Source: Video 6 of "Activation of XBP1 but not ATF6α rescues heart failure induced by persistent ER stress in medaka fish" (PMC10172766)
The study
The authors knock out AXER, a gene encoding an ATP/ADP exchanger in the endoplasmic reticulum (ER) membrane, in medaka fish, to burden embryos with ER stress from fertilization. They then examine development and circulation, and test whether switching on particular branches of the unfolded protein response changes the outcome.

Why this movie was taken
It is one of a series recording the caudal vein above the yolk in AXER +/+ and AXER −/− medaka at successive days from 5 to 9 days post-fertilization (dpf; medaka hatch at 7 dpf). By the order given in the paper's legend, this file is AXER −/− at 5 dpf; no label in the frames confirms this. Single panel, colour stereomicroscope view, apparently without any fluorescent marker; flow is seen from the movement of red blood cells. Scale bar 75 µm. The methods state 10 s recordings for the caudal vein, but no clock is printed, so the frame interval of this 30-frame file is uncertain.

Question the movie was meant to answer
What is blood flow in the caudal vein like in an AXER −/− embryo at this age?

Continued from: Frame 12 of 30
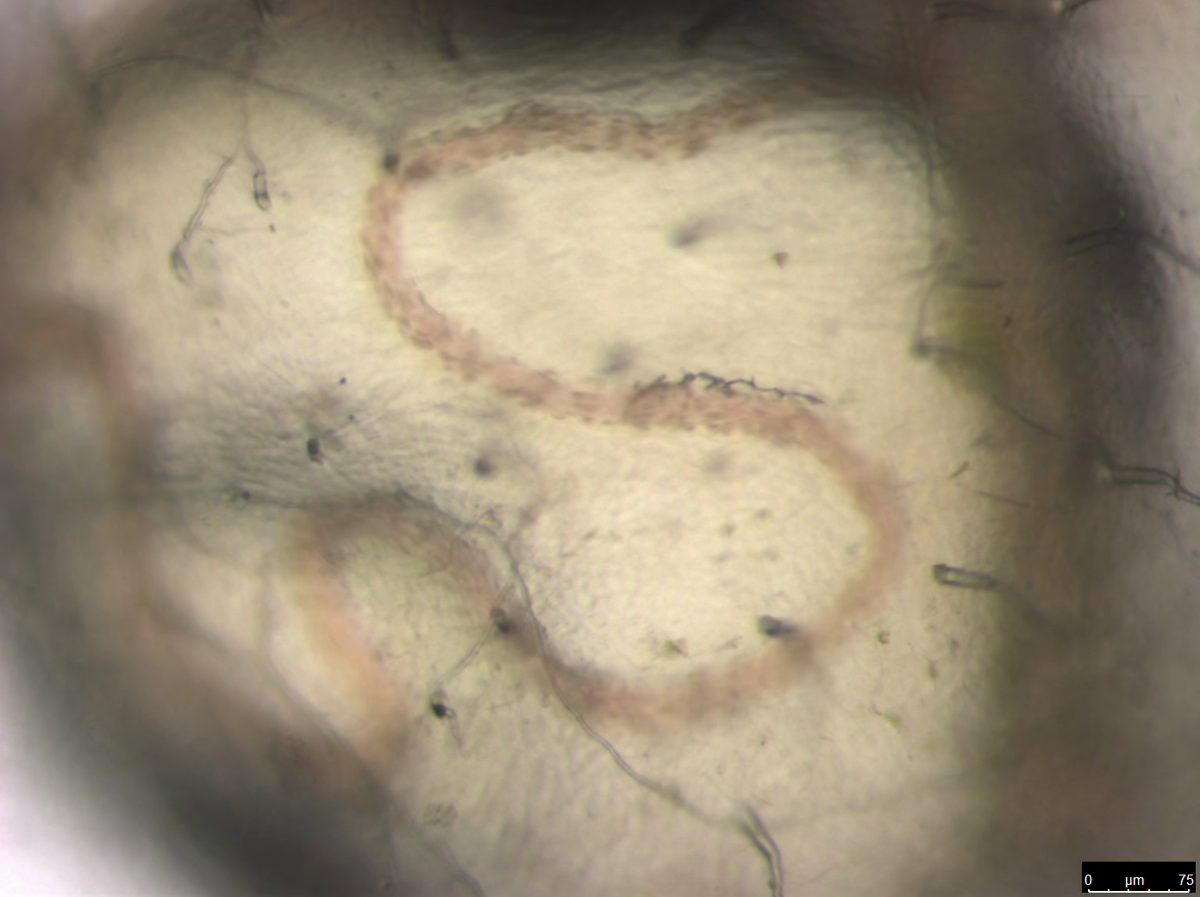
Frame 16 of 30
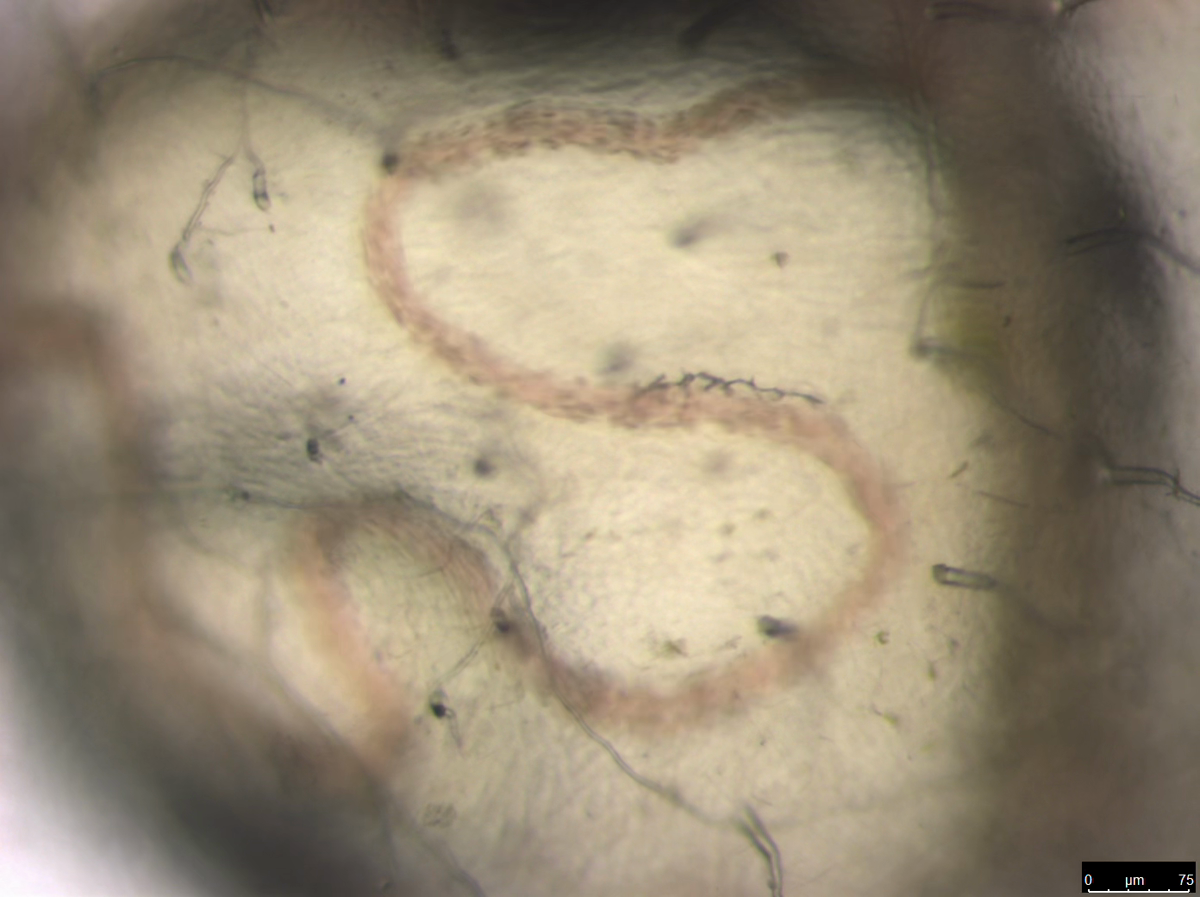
Flow surges and slackens a third time, so its pulsation is now recurring. Red cells advance about 42 µm between the second and third frames from the last, then 37 µm and 32 µm. Blurred dark tissue just outside the upper stretch and first bend twitches once in each of these cycles, roughly every four frames, and cells advance farther as it does. It is probably the heart or tissue shaken by it.

The vein's uneven spots clear quickly. The dark cluster at the entrance to the first bend is gone one frame later, confirming a passing group rather than a clot. The pale segment before the melanophore moves on beneath the pigment cell, and the denser blood behind it fills the place, so it was a plasma-rich gap and not a constriction.

The upper stretch now holds distinct, dark, lengthwise red cells with paler gaps between them, as expected of slower blood, while the bend and the vessel just beyond it have become smoother. Since flow has slowed in both, cell orientation may contribute: fish red cells are flattened ellipsoids, so a cell seen edge-on should look narrow and dark, and one seen face-on broad and pale. Packing and focal depth remain alternatives.

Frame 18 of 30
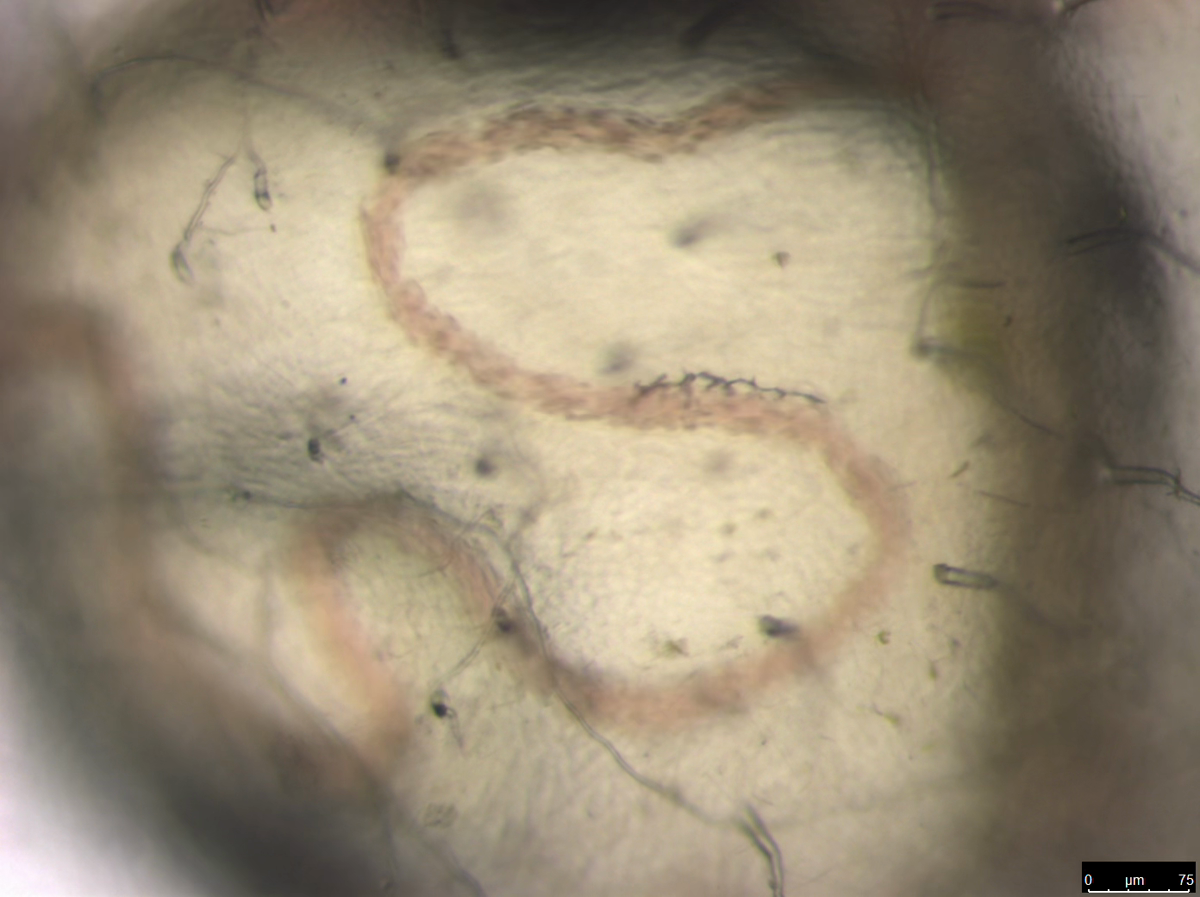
Red cells surge in another beat, advancing about 36 µm and then 45 µm, the largest step so far. The dark tissue outside the first bend twitches again as they do, which links the surge to the heartbeat. In the upper stretch, separate dark cells draw out into lengthwise streaks and then begin to stand out again in a new arrangement. Streaking that accompanies faster flow is expected when cells travel farther during each exposure. Dark cells nevertheless remained distinct just past the first bend while the upper stretch was streaked, so packing and orientation still shape how each region looks.

The column's inner edge is now uneven where it leaves the bend, with a small bulge of cells beside a paler, thinner part. The vessel's course is unchanged, so the cells are probably leaving a variable plasma layer along the endothelium. Without a visible wall, the edge of the column marks where the cells lie and cannot establish the vessel's diameter. Perfusion continues without a visible plug.

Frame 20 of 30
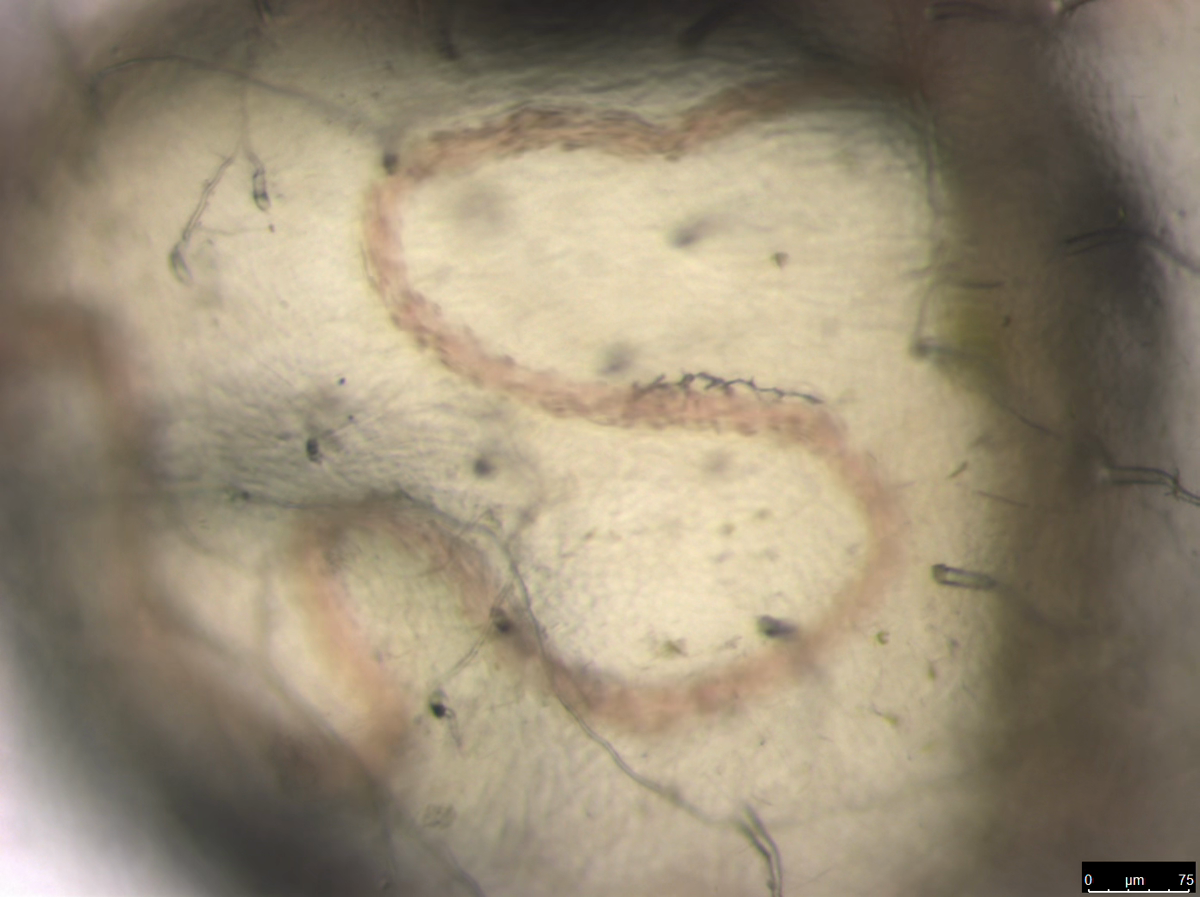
Red cells come down from their surge: after the 45 µm step just before this interval they advance about 40 µm and then 36 µm. In the first of the two new frames, short, separate cells stand out sharply in the upper stretch, while oriented streaks also appear in the first bend and in the deeper loop near the end of the visible vein. One frame later, the upper stretch is more drawn out and the deeper loop more blended, although flow has not yet picked up. Texture is therefore only a loose guide to speed, and local packing and orientation contribute to it. The slowing is nevertheless shared by stretches far apart, as expected between heart contractions.

The uneven inner edge beyond that bend changes shape from frame to frame, and a small gap at the lower edge before the melanophore has filled. Both fit cells passing beside a variable plasma layer rather than a fixed wall defect or adherent clot. The presumed mutant's vein stays perfused, with blood still heading for the deeper loop.

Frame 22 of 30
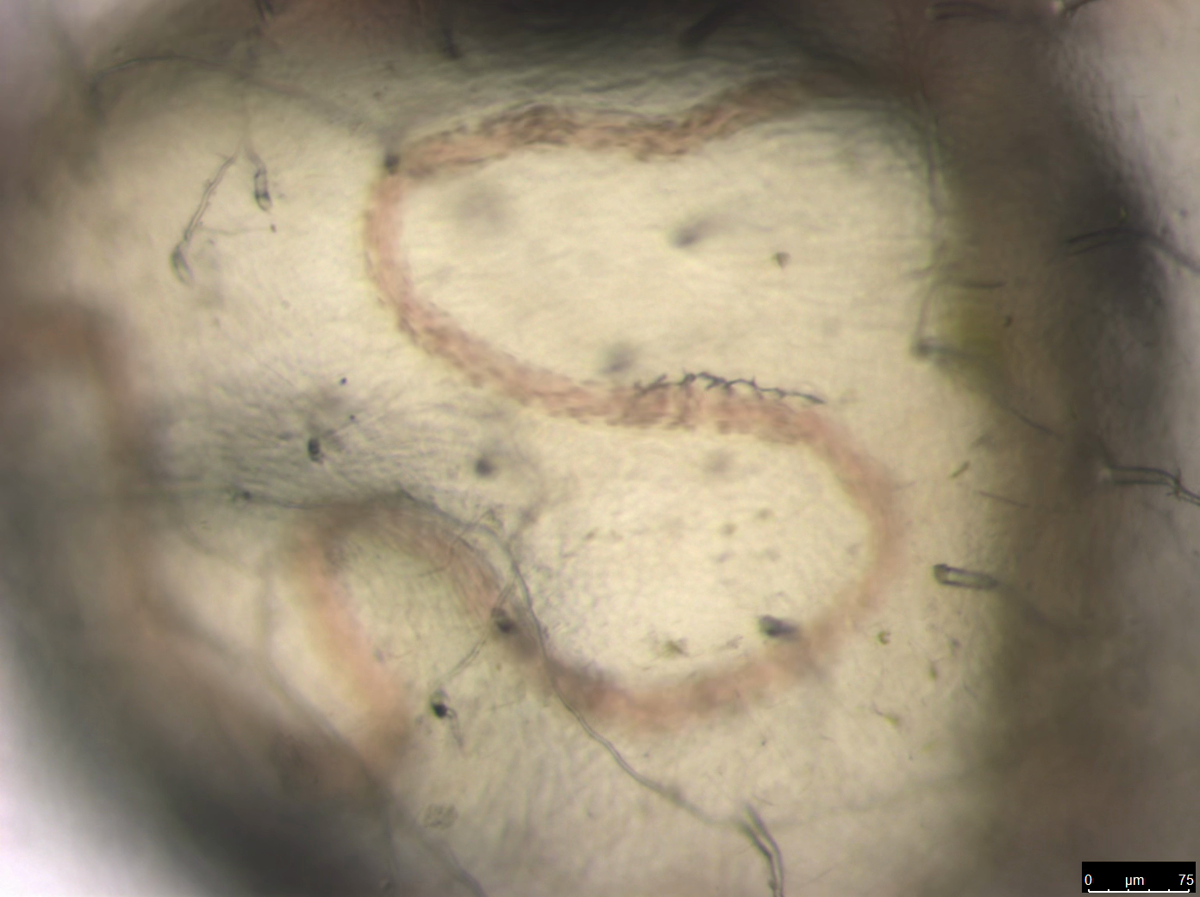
Red cells pick up speed again, advancing about 40 µm and then 42 µm per frame, and the tissue outside the first bend twitches once more. The upper stretch stays drawn into streaks for one more frame, then shows shorter, separate cells with a dense group midway along it, while the first bend turns pale and smooth. The blended bend at the same moment still requires differences in packing, cell orientation or depth.

Surges and twitches have now recurred about every 3.7 frames, so the rhythm is resolved in frames even though its true rate is not. If the 30 frames span the full 10 s, that would be about 48 beats a minute, whereas medaka embryos near 28 °C average about 163 (PMC7005164). The frames are therefore probably closer together than a third of a second, or sampling is too sparse and disguises a faster rate.

The ragged inner edge past the bend has smoothed, supporting transient plasma gaps rather than attached cells. Beneath the melanophore, some dark marks lie across the vessel in unchanged places, probably overlying pigment processes. No stall or plug appears.

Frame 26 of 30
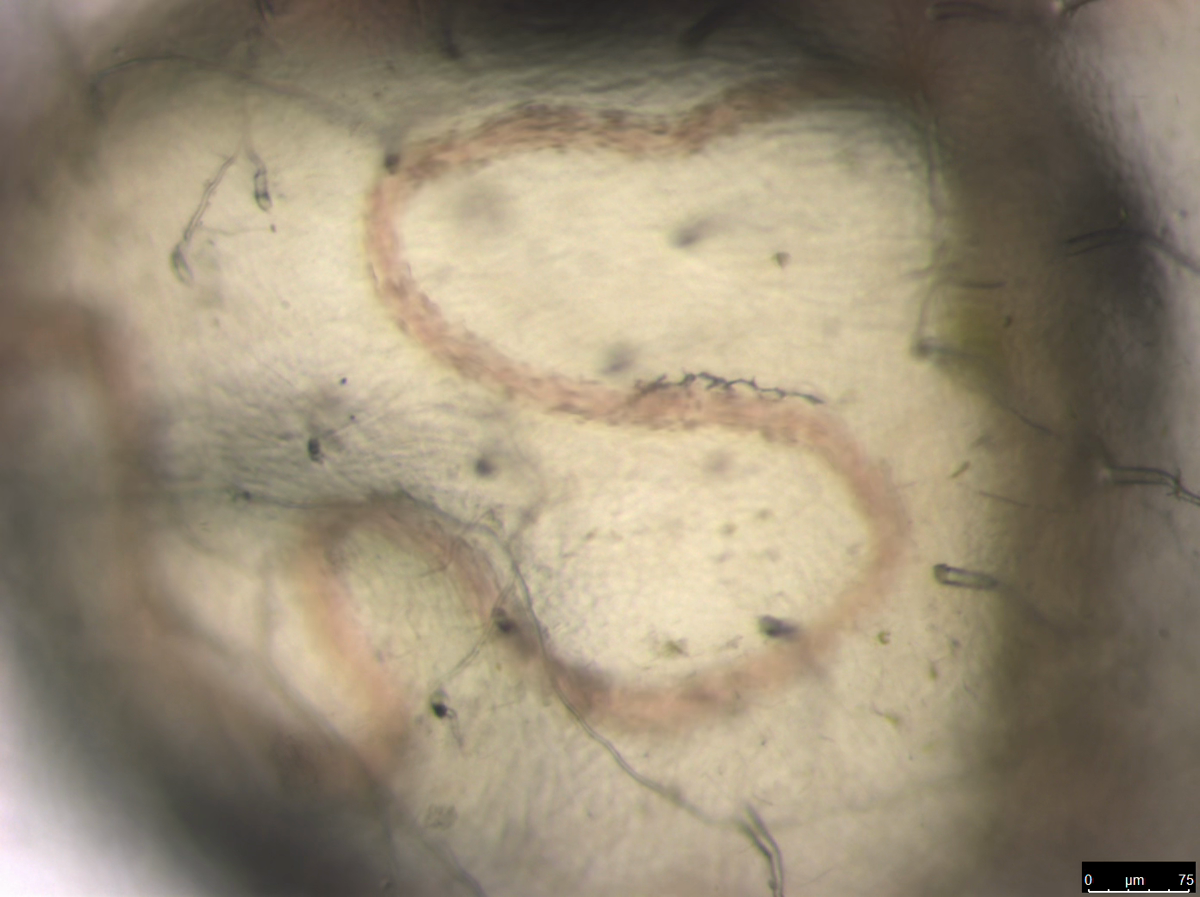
Red cells keep pulsing along the vein: their advance slackens to about 36 µm, rises to about 42 µm and begins to fall again, with a tissue twitch close to the faster step. The upper stretch goes through another streaked phase around this rise. Its separate cells draw out into long lines that curve together around the kink, as expected of smooth laminar flow without eddies. Shorter, distinct cells then return there, followed by sharp dark cells along both margins just past the first bend, while the vein before the melanophore stays blended. Speed changes reach all these stretches together, so the uneven texture between them comes largely from how the cells are packed and oriented.

Cells that briefly lined the outer margin of the first bend were gone one frame later, so they were carried along rather than adhering to endothelium. By contrast, the dark cross-marks beneath the melanophore still hold their places while blood changes around them, as overlying pigment processes would.

The presumed mutant remains perfused, with no stall in any step.

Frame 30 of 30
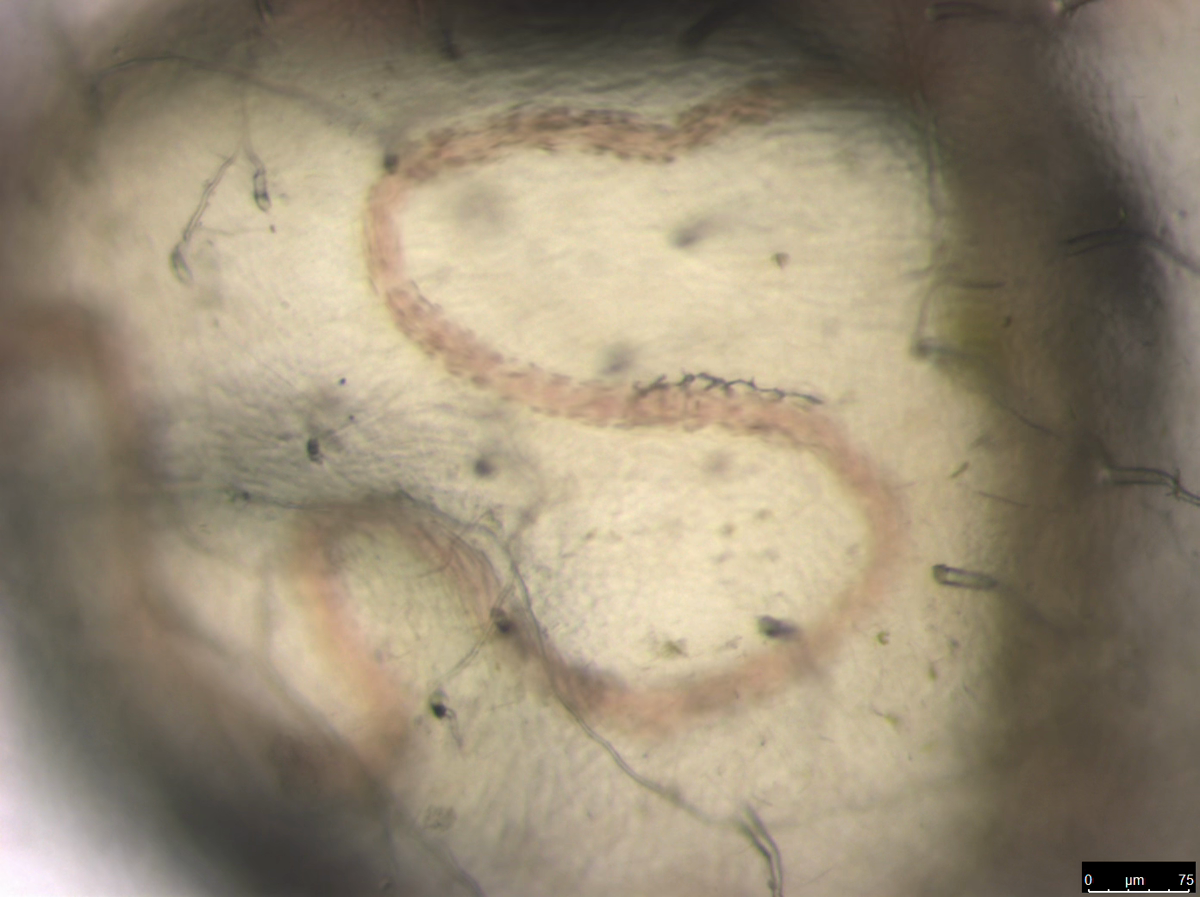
Red cells are still streaming toward the deeper loop as the recording ends, after one more slow and fast swing. They advance only about 31-32 µm in the first two steps, about 38 µm in the third as the tissue outside the bend twitches, and about 35 µm in the last. Cells in the upper stretch draw into streaks while the diagonal blends. In the final frame, short separate cells then stand out together in the upper stretch, past the first bend, along the lower margin before the melanophore and, as lines, in the deeper loop. Fixed landmarks look about as sharp throughout, so focus is an unlikely cause, and slower flow is the likely one. The first bend stays pale and smooth, however, so cell packing or orientation still matters.

The presumed AXER −/− embryo at 5 dpf therefore has a blood-filled vein with one-way, pulsatile flow. Cells advanced in every step, by about 37 µm per frame on average and never less than about 31 µm, so no lasting plug or sustained stall occurred. Whether that pace is normal needs a wild-type comparison, and its value per second needs the true frame interval.

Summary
The heart drives blood through the embryo, and the yolk vein returns it across the yolk. Haemoglobin-rich red cells supply the contrast and act as flow tracers.

The vein is already formed and filled at the start (frame 1). Its red cells move one way, from the upper stretch through the first bend, past the melanophore and on to the deeper loop, in every step to frame 30. They advance about 37 µm per frame on average (about 31 to 45 µm). Flow is layered: cells in the core advance about 40 µm per frame, while those near the walls advance roughly 25 to 27 µm. Flow is also pulsatile. The advance swells and falls by about 10% every 3.7 frames or so, in step with twitching of tissue beside the first bend, probably the heart or tissue it shakes. Packing is uneven: a plasma-rich gap travels along the diagonal with the blood (frames 9–13), and a dark cluster at the bend (frame 12) clears one frame later. The upper stretch alternates between streaks and separate cells, partly because of these speed changes and partly because of packing and orientation.

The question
The movie largely answers it. If the file is AXER −/− at 5 dpf, as the legend order suggests, this embryo's caudal vein carries continuous, one-way, pulsatile flow, with no plug or sustained stall.

Sister recordings, again identified by file order, set this in scale. In the core, cells advance about 59 µm per frame in the +/+ embryo at 5 dpf and 47 µm at 6 dpf, against about 40 µm here. In AXER −/− they advance only about 3 µm per frame at 7 dpf and do not move at 8 or 9 dpf. Flow here is therefore much closer to wild type than to the later failure, although perhaps somewhat slower. With one embryo per recording, and assuming equal frame intervals, that difference cannot be assigned to losing AXER.

Speed per second and true heart rate are unknown. At 10 s for 30 frames, flow would average about 110 µm/s and the pulse would be about 48 per minute. Medaka embryos at 28 °C average about 163 (PMC7005164), so the frames are probably closer together, or sparse sampling disguises a faster beat.

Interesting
1. Red cells travel in uneven groups with plasma-rich gaps (frames 9–13). This could reflect ordinary partitioning at upstream branches, low haematocrit or weak cell aggregation. I am sure of the unevenness, but not of its cause. High-speed imaging of labelled red cells and plasma in both genotypes would test this.

2. The pulse persists into the yolk vein: cell advance rises and falls with the tissue twitch, upstream and downstream together. I am fairly confident of the link, but not of the beat rate. A similar pulse of about four frames appears in the +/+ embryo at 5 dpf. Recording heart and vein together at 100 or more frames per second would give the rate and show whether pulse size changes before flow fails.

3. A melanophore lies along the vein, with processes probably crossing over it (frames 12, 26). Yolk pigment cells associate with vessels in other fish, notably *Fundulus*, perhaps through endothelial cues. The position is clear, but contact and attraction are guesses. Time-lapse of pigment cells with an endothelial reporter, including embryos with blocked circulation, would separate vessel cues from flow.

